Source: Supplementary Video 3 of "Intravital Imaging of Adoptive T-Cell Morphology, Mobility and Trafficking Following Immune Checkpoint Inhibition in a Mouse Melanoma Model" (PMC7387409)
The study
The authors implant ovalbumin- and mCherry-expressing amelanotic melanoma cells (B78ChOva-mCherry) under the skin of C57BL/6 mice, transfer ovalbumin-specific OT-I CD8+ GFP+ T cells intravenously on Day 10, give checkpoint inhibitors or vehicle from Day 13, and image surgically exposed skin-flap tumors in living, anaesthetised mice by two-photon microscopy.

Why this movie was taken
It is the combined anti-CTLA-4 plus anti-PD-L1 example, filmed on Day 21; companion movies show vehicle control and anti-PD-L1 alone. Green: GFP+ transferred T cells. Red: mCherry+ tumor cells. Cyan: collagen fibers (second harmonic signal), used to locate the tumor periphery. Single panel, 512 by 512 pixels, 36 frames. Methods give z-stacks to 100-120 µm depth, maximum-intensity projected for analysis, every 30 s for about 30 min; the exact time span of this file is not stated. No clock or scale bar is visible in the supplied frames.

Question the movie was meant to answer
How do the transferred T cells move, and what shapes do they take, in different parts of a tumor under this treatment?

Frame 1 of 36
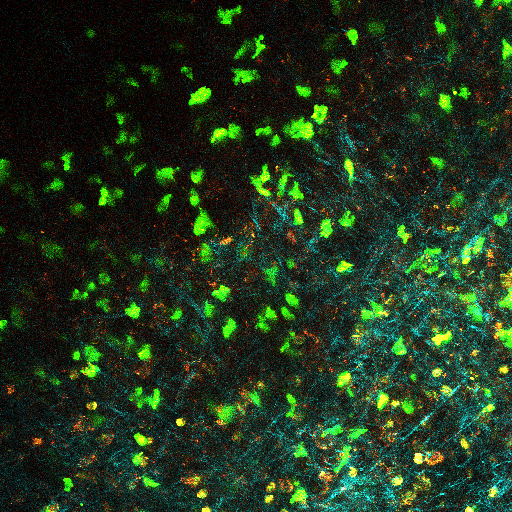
OT-I CD8+ T cells have infiltrated this melanoma in large numbers, eleven days after transfer and eight days after checkpoint treatment began. Their receptor recognises an ovalbumin peptide on MHC class I, which B78ChOva tumor cells can present. In other work, such T cells crawl by actin-driven amoeboid movement, then slow and round up or spread against a target when the receptor engages. CTLA-4 blockade mainly releases co-stimulation, while PD-L1 blockade lifts a brake on receptor and CD28 signalling. The movie asks how T cells move and what shapes they take under both.

Collagen fibers are dense on one side, marking the tumor periphery, and thin out away from it, probably toward the tumor interior. GFP+ T cells occupy both zones, singly and in small clusters. Many are lobed, wedge-shaped or elongated rather than round, which suggests active crawling or contact with neighbours, though one frame cannot show motion. The mCherry signal is patchy and fragmentary, with few intact tumor cells. Killing could explain this, but the vehicle companion also shows sparse mCherry cells, so weak expression or depth is at least as likely. Small round bodies bright in both channels lie mostly among the collagen; similar bodies occur in that companion where T cells are few, so many are probably autofluorescent phagocytes or cells carrying debris rather than T cells.

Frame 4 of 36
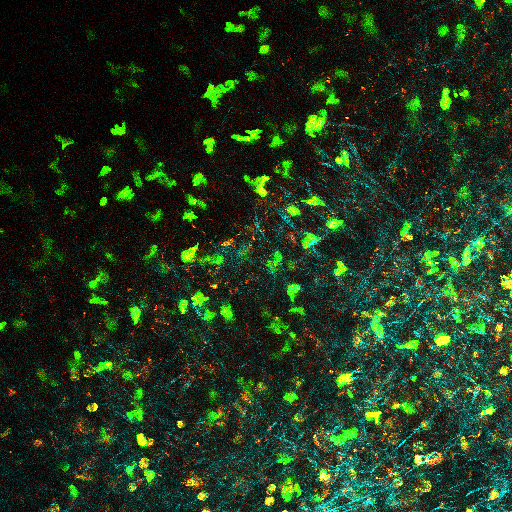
OT-I cells are now clearly crawling, each on its own path, as expected if they are searching tissue rather than following one shared cue. Among the collagen near the edge, two neighbouring T cells move roughly half a body length or more in opposing directions, while the fibers stay in place, so tissue drift cannot explain the movement. If these frames are 30 s apart, that is a few micrometres per minute, typical of amoeboid T cells in other tissues.

Their outlines lengthen, round up and branch from frame to frame, probably through cycles of actin protrusion and myosin contraction. Other T cells reshape without travelling, which could mean target engagement or confinement.

Contacts look brief: a pair in the interior comes apart, and one large wedge resolves into two cells, so some lobed shapes were overlaps. Many small dual-bright bodies stay put, favouring sessile phagocytes or debris over migrating T cells. The mCherry fragments barely change, so no killing is evident.

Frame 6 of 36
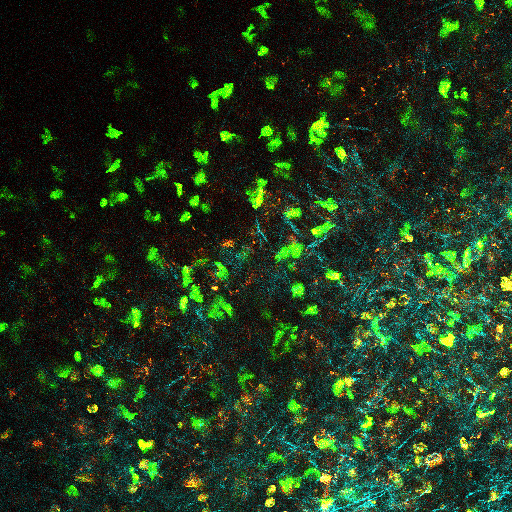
The OT-I cells continue to search independently, and neighbours repeatedly meet and part. In the interior, an elongated body resolves into two T cells that move apart, and one of them ends up against another T cell. Where collagen begins, two others converge until they touch. Such meetings need no mutual attraction; random crawling in crowded tissue would produce them.

Motility is not uniform. A branched body beside mCherry fragments, and a larger T-cell cluster near the collagen, keep reshaping while barely changing position. The branched body covers at least twice the area of a typical neighbour, and separate outlines drew together there in the preceding frames, so it is probably two or more T cells overlapping rather than one arrested cell. What holds such groups, antigen contact or simple confinement, would need calcium or synapse markers to tell. One T cell stretches parallel to a nearby fiber, hinting at contact guidance, though others nearby ignore fiber direction.

Several T cells now curve around a dim space containing mCherry specks. This could be a weakly labelled tumor cell or another obstacle, and no target dies here. The small dual-bright bodies mostly remain stationary, still unlike the crawling T cells.

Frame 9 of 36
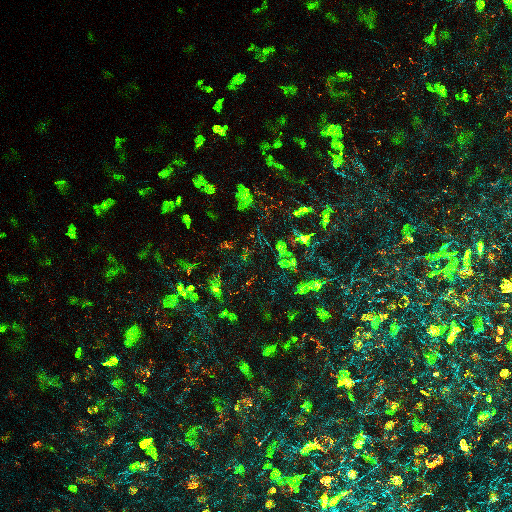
The OT-I cells keep forming and dissolving contacts with little lasting commitment to any one site. Near the mCherry specks, the T cells that curved around the dim space have rearranged. One of its flanking cells moves inward until it overlies the brightest speck, while three neighbours gather, overlap and partly separate. The dim space is therefore probably not a fixed barrier, although T cells may be passing above or below it. The cell over the speck could be probing antigen, but that speck and the nearby fragments look otherwise unchanged, so no killing is evident.

The branched body beside mCherry fragments has edged away from them by almost a body width and become compact. It still covers more than twice the area of a typical T cell, so it probably remains an overlapping group that moves off, which weakens the case for firm antigen arrest. The cluster among the collagen stays put while reshaping, so confinement or sustained contact remains possible there.

In the interior, a long, thin strand appears behind another T cell, curving around a dark gap. It is dimmer than the cell beside it, so it could be a process drawn out through tight tissue or a separate, deeper cell.

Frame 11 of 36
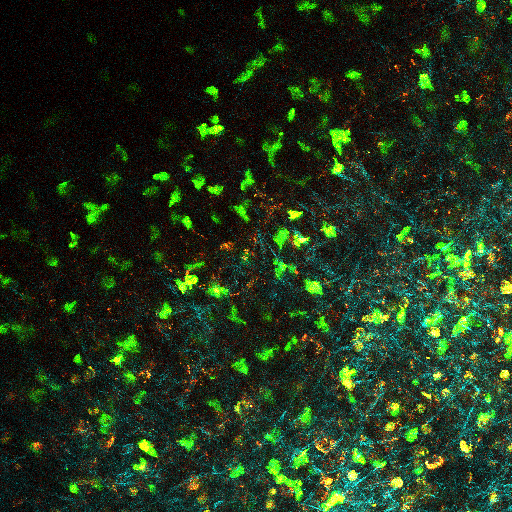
The OT-I cells keep trading partners, with contacts forming and breaking at the same time in nearby tissue. In the interior, the large compact body beside the mCherry fragments pinches into an hourglass and then becomes two T cells heading apart. Division is possible, but the fast split and the irregular, crawling shapes favour two overlapping cells moving away from each other. Two other joined pairs also separate, while a short way off three T cells converge and end up touching. Search at close quarters explains this without durable T-cell pairing.

The cluster among the collagen has opened from a compact ring into several lobed bodies, at least one extending outward. It probably holds several cells jostling in one place rather than a fixed group, though what keeps them there remains unknown.

The thin strand around the dark gap stays in place, faint, after the T cell beside it pulls away and branches. It was therefore probably a separate, dimmer cell or left-behind material, not a process of that cell. The mCherry fragments barely change, so killing is still not evident.

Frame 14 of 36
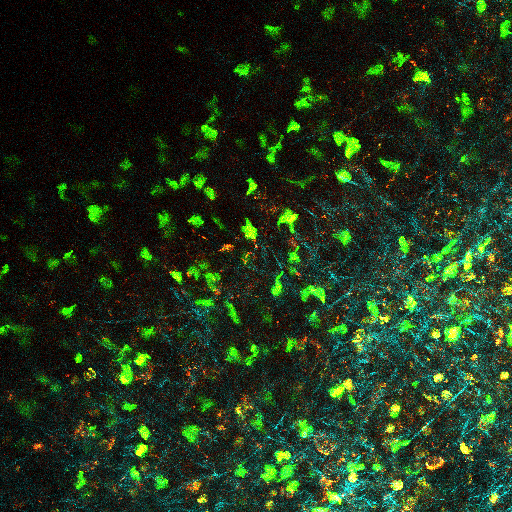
The OT-I cells keep crawling and changing shape, but travel and deformation are only loosely linked. Near where the collagen begins, one T cell moves off with its body in front and a narrow tail behind, probably a stretched uropod that myosin contraction has yet to retract. A neighbour hardly travels, yet turns from a compact oval into an arch, perhaps by extending around an obstacle, though two overlapping cells could look the same.

Contacts still turn over. One joined pair separates beside mCherry fragments, while two other T cells converge until their outlines merge. Nearby, a T cell advances to an mCherry strand and slows there, consistent with probing for antigen but too brief to call arrest. The strand persists, so no killing is evident.

The collagen cluster has loosened further into elongated cells, some lying along the local fiber direction. This weakens the idea of a tightly held group and fits crawling through the matrix. The faint interior strand has stayed put, as expected of a separate body rather than part of a crawling T cell.

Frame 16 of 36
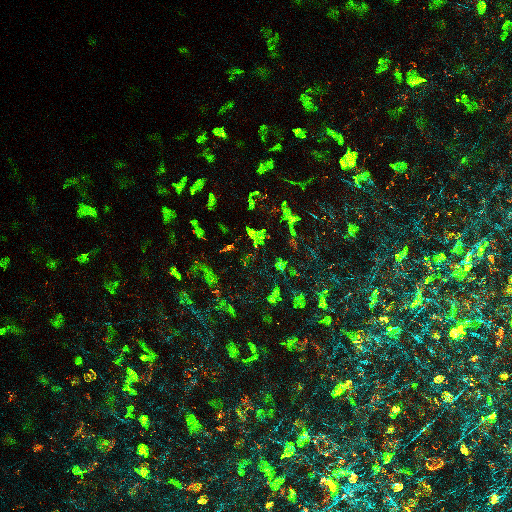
The OT-I cells continue their short-lived encounters, with one contact giving way to another. Near the first collagen fibers, a joined pair pulls apart; the larger cell then lengthens toward a third T cell, reaches it and broadens, while the third edges along the collagen. A branched interior body also resolves into two diverging cells.

The tailed T cell has drawn in its tail and become compact with little net movement, supporting a retracting uropod. The arch beside it was two overlapping T cells, not one bending around an obstacle, since it separates into two bodies.

Beside the mCherry fragments, behaviour differs. One T cell curls into a hook around some specks, and two others extend branches while shifting less than a body length. They may be probing antigen-bearing material or feeling for a way through tight tissue; shape alone cannot show receptor engagement. The fragments persist, so no killing is evident.

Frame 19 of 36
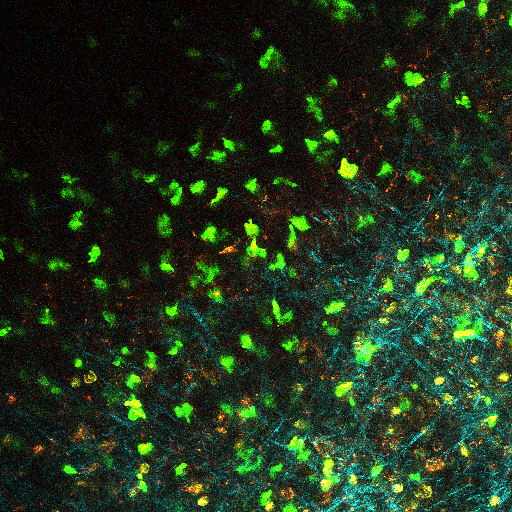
The OT-I cells are still probing briefly and moving on, and the hooked T cell shows this best. Its body crawls away from the mCherry specks while a thin tail stays stretched back to them, then the tail shortens and the cell ends up compact against the T cell ahead. The hook was therefore probably a cell about to leave, its rear held by adhesion or a tight gap until myosin contraction freed it. The specks remain, so no killing is evident.

The branched body nearby divides into a compact T cell and a tapered one that still overlies mCherry material. I had read its branches as one cell probing, but overlap now explains them better.

Among the first collagen fibers, two T cells touch and part while two neighbours lengthen and join; deeper in the collagen, another pair converges beside dual-bright material. One large dual-bright cell reshapes with little travel, so it is probably alive rather than debris, though its identity is uncertain.

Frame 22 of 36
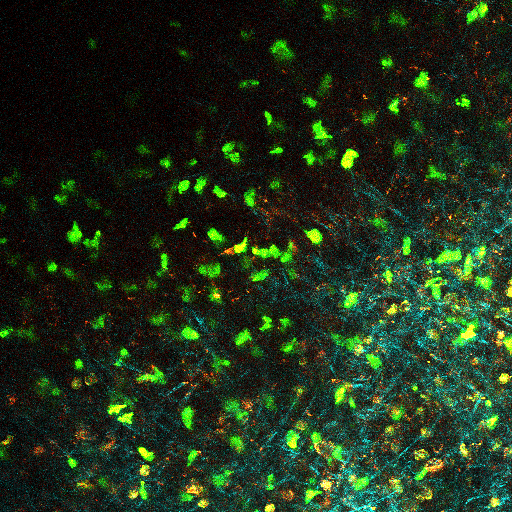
The OT-I cells are still alternating between travel and contact, and the cell that had hooked around one set of mCherry specks now reaches another possible piece of tumor material. It separates from the compact T cell it had met, crawls about a body length, and in the last two frames lies against the bright mCherry spindle, its outline lengthening. One T cell thus visits two mCherry sites in succession. It could be scanning ovalbumin peptide on a tumor cell, but two frames cannot establish arrest. The spindle keeps its place and rough shape, so no killing is evident.

The T cell it left meanwhile shifts toward the tapered cell that has been overlying other mCherry specks, and their outlines link into a chain, probably of three cells. A T cell just above keeps a steady course while becoming compact, so directed steps and crowding coexist within a few cell widths.

Deeper in the collagen, a large speckled body partly resolves as a T cell emerges beside it, leaving mCherry-bearing material behind. Some dual-bright signal there was therefore probably T cells overlapping phagocytes or debris, rather than T cells carrying tumor label.

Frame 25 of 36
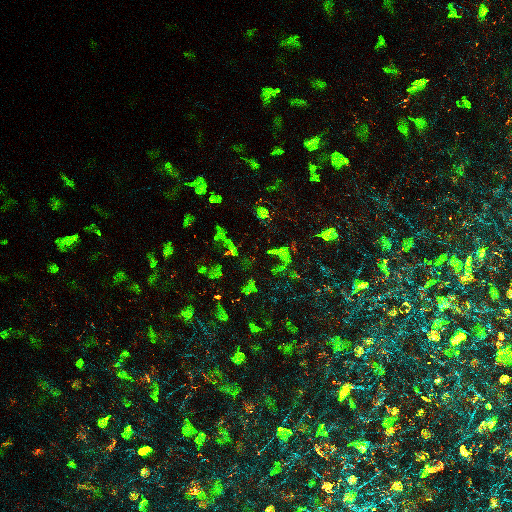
The OT-I cells are still sampling mCherry material and leaving it, and one encounter now shows clean release. The T cell that lay over the bright speck shifts to one side, stretches with its rear still touching, then breaks away as a wedge. The speck stays behind unchanged, so this contact ended without visible killing, or the T cell only passed above or below it.

The spindle behaves differently. With one T cell against it and a second close by, it loses about 60% of its visible area within two to three frames, while a neighbouring mCherry patch keeps its signal. Covering by the T cell, damage, retraction or movement out of the imaged depth could each explain this; a death marker would be needed to tell. Depth matters here, because the collagen margin has retreated about five cell widths toward the periphery since frame 1 while sessile bodies have moved only about one, so the imaged slab is probably shifting through the tissue.

Near the first collagen fibers, two T cells now crawl with thin tails trailing, probably uropods. The three-cell chain bends into a hook without coming apart, a longer contact than most, while a branched body beside other mCherry fragments resolves into two separating cells.

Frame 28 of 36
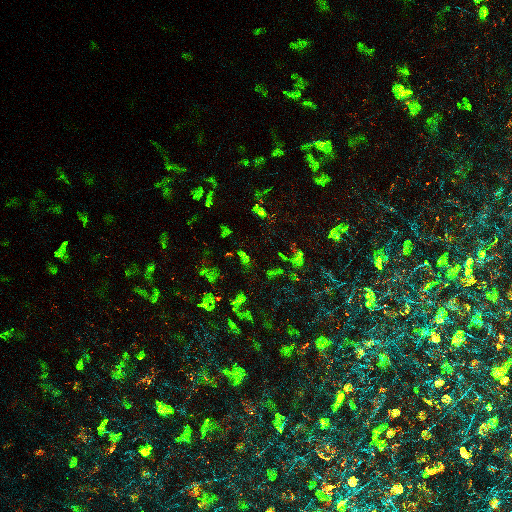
The OT-I cells keep revisiting the same mCherry material in turn, and one released speck now draws a new visitor. A different T cell from the one that broke away crawls steadily toward the bright speck from the opposite side and ends against it. This could be a fresh antigen scan or a chance crossing; the contact has only just formed.

The T cell at the spindle separates from its T-cell partner and slides aside, exposing only a short mCherry strand, about a third of the area the spindle had before that cell lay on it. Covering by the T cell therefore cannot be the whole explanation. Damage, retraction and a shift out of the imaged depth all remain possible, and nothing here reports death.

One tailed T cell travels away from its tail, as expected for a trailing uropod, while a dimmer T cell leaves nearby mCherry fragments; the two meet and their outlines merge. The departed wedge shortens against another T cell, while the hooked chain breaks up, so even that longer contact was temporary.

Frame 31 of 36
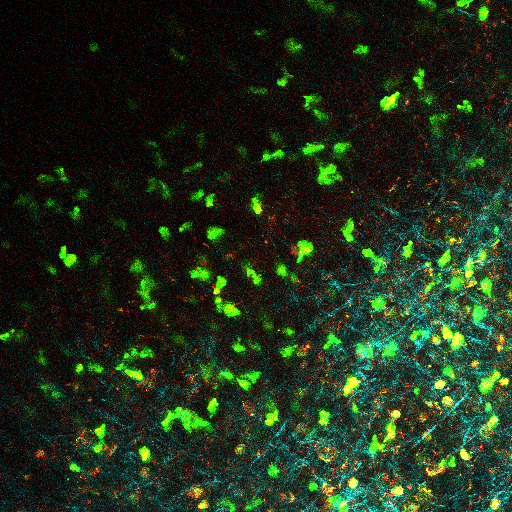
The OT-I cells continue to gather and disperse locally, while a few stay longer at mCherry material. At the first collagen fibers, three T cells converge into a chain that fuses in outline into a broad arch, and a compact cell now lies just off one end. Earlier arches resolved into separate cells, so this is probably several T cells in contact or overlap.

In the interior, one T cell stays against an mCherry patch while its trailing process swings from its side to behind it. Turning without leaving could mean antigen scanning or a tight space, and the patch keeps its signal. Nearby, two T cells extend narrow ends toward each other across a bright speck. The T cell that visited the spindle has moved about a body away, yet the remnant keeps dimming. Fading without contact could follow injury, but a slow shift of the imaged depth would do the same, so killing is not established.

Among the collagen, an elongated T cell moves onto a round dual-bright body until they appear as one, further evidence that overlap contributes to the dual signal.

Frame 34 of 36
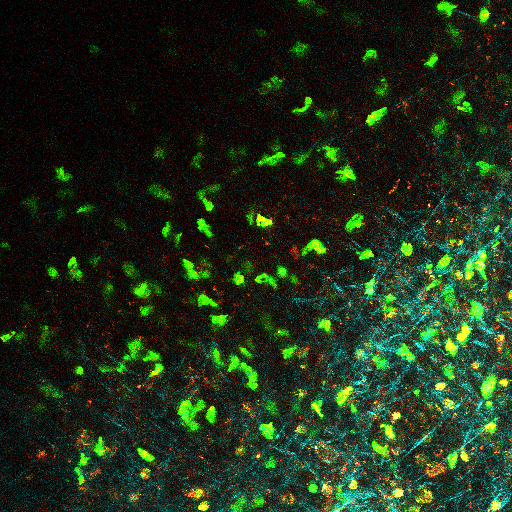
The OT-I cells are again releasing the sites where some had lingered. The interior T cell that turned against an mCherry patch now shifts its body away, its narrow rear still pointing back, and the patch stays behind. The earlier swing of its process was therefore probably a lead-up to departure, and this contact too ends without visible killing.

The narrow end below the bright speck was probably a separate T cell, since it fills out into its own body and parts from its neighbour, while the upper T cell crawls off and rounds up. The speck no longer stands out there. A spot in the departing cell could be carried material or overlap, so its loss cannot be read as tumor death.

At the first collagen fibers, the broad arch folds into a compact, branched group beside another T cell, so contact persists there while its members rearrange. Two dual-bright cells in the interior shift and reshape, unlike the stationary round bodies in the collagen; these are probably T cells overlapping or carrying tumor material.

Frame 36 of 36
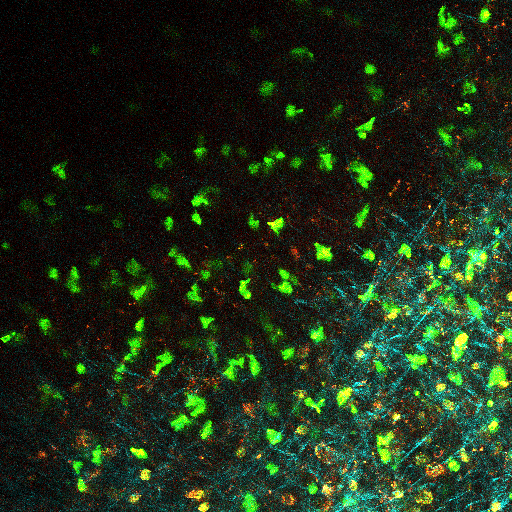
The OT-I cells end the movie as they have behaved throughout, alternating short crawls with brief contacts. At the first collagen fibers, the compact group opens as one member peels off, and the neighbouring chain parts into two bodies. Deeper in the collagen, two other T cells converge until their outlines merge.

One interior dual-bright cell moves about a body width, going from blocky to tapered to pointed, and its mCherry signal travels with it. Its mCherry relative to GFP is about twice that of most interior T cells, which favours carried or internalised tumor material over chance overlap, though channel bleed-through remains possible because its GFP is near the display limit. Another T cell just inside the collagen border changes from an arch to an oval and then a spiky body, so an arch can be one cell and need not be an overlap.

No tumor cell is seen to die. Little of the spindle a T cell lay on now remains, but the shift in imaged depth leaves its fate open. T cells search both margin and interior, but this movie alone cannot attribute that motility to the combined blockade; that needs replicate tumors compared with controls.

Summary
OT-I CD8+ T cells crawl through this melanoma, probably by actin-driven protrusion and myosin-driven retraction of the rear. Their receptor can recognise ovalbumin peptide on tumor cells, so each stop could be antigen scanning, confinement or chance crowding. At 30 s per frame the movie would span about 17.5 minutes, but its interval is not stated.

From frame 4 on, neighbouring T cells took separate paths, and contacts formed and broke throughout. A T-cell cluster among the collagen reshaped in place through frame 9, then opened and loosened by frames 11 to 14. Around frames 14 to 19, tails stretched and retracted as T cells left tight or adhesive sites. From frames 22 to 34, T cells reached mCherry material and mostly moved on. One mCherry spindle lost about 60% of its area between frames 22 and 25 with a T cell against it, and kept fading after that cell left. No tumor cell demonstrably died. Throughout, the collagen margin receded much further than sessile bodies drifted, so the imaged depth was probably shifting.

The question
This movie answers partly. After drift correction, T cells step about a quarter of a cell diameter per frame both in collagen-poor interior and among collagen, and are similarly elongated in both. The zones therefore share behaviours. Within each, fast travellers mix with cells that barely move: over nine frames the middle half of tracks ranges from about 0.2 to 2 diameters. Tailed cells near the border (frames 14 and 25) show shape changing with movement, and overlap in projection makes many lobed or branched shapes uncertain.

By the same measure, median displacement was about 0.8 diameters here, 1.5 in the vehicle companion and 0.5 in the anti-PD-L1 companion, with far more T cells in view here. That is one film each, with crowding that breaks tracks, so it is not a treatment effect. In other work, PD-1–PD-L1 blockade restored CD8 T-cell motility in one viral setting, and CTLA-4 effects vary with context (PMC6277866).

Absence of clear killing says little. In liver metastases and spleen, T cells killed about one to three tumor cells per day, with calcium influx about 40 min before caspase-3 activity (PMC7681101).

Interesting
A few GFP+ bodies stay all movie, moving only with the tissue drift. One is lobed and keeps changing outline beyond the main collagen, one is a smooth oval nearer the interior, and one is a small elongated body beside a dual-bright cell in the collagen. They could be antigen-arrested, trapped or dying. I am fairly sure they stay, unsure why; calcium and viability reporters would test this.

The spindle's loss is the best candidate for tumor-cell damage, since a neighbouring mCherry patch kept its signal. Axial drift could mimic it if the two lie at different depths, so confidence is low; a caspase reporter and the original z-stacks would test it.

The deepest collagen-poor region loses nearly 90% of its visible T-cell area by frame 36. Its background also darkens and the collagen margin recedes, so a shift in imaged depth explains this better than T cells leaving. Confidence is moderate; drift-corrected 3D counts would test it.

Dual-bright bodies behave in two ways: round ones among the collagen mostly stay and also occur in the vehicle companion, while an interior one travels with its mCherry signal (frames 34 to 36). These could be phagocytes and T cells carrying tumor material. Confidence is moderate for the difference, low for identity; a myeloid marker and spectral controls would test it.

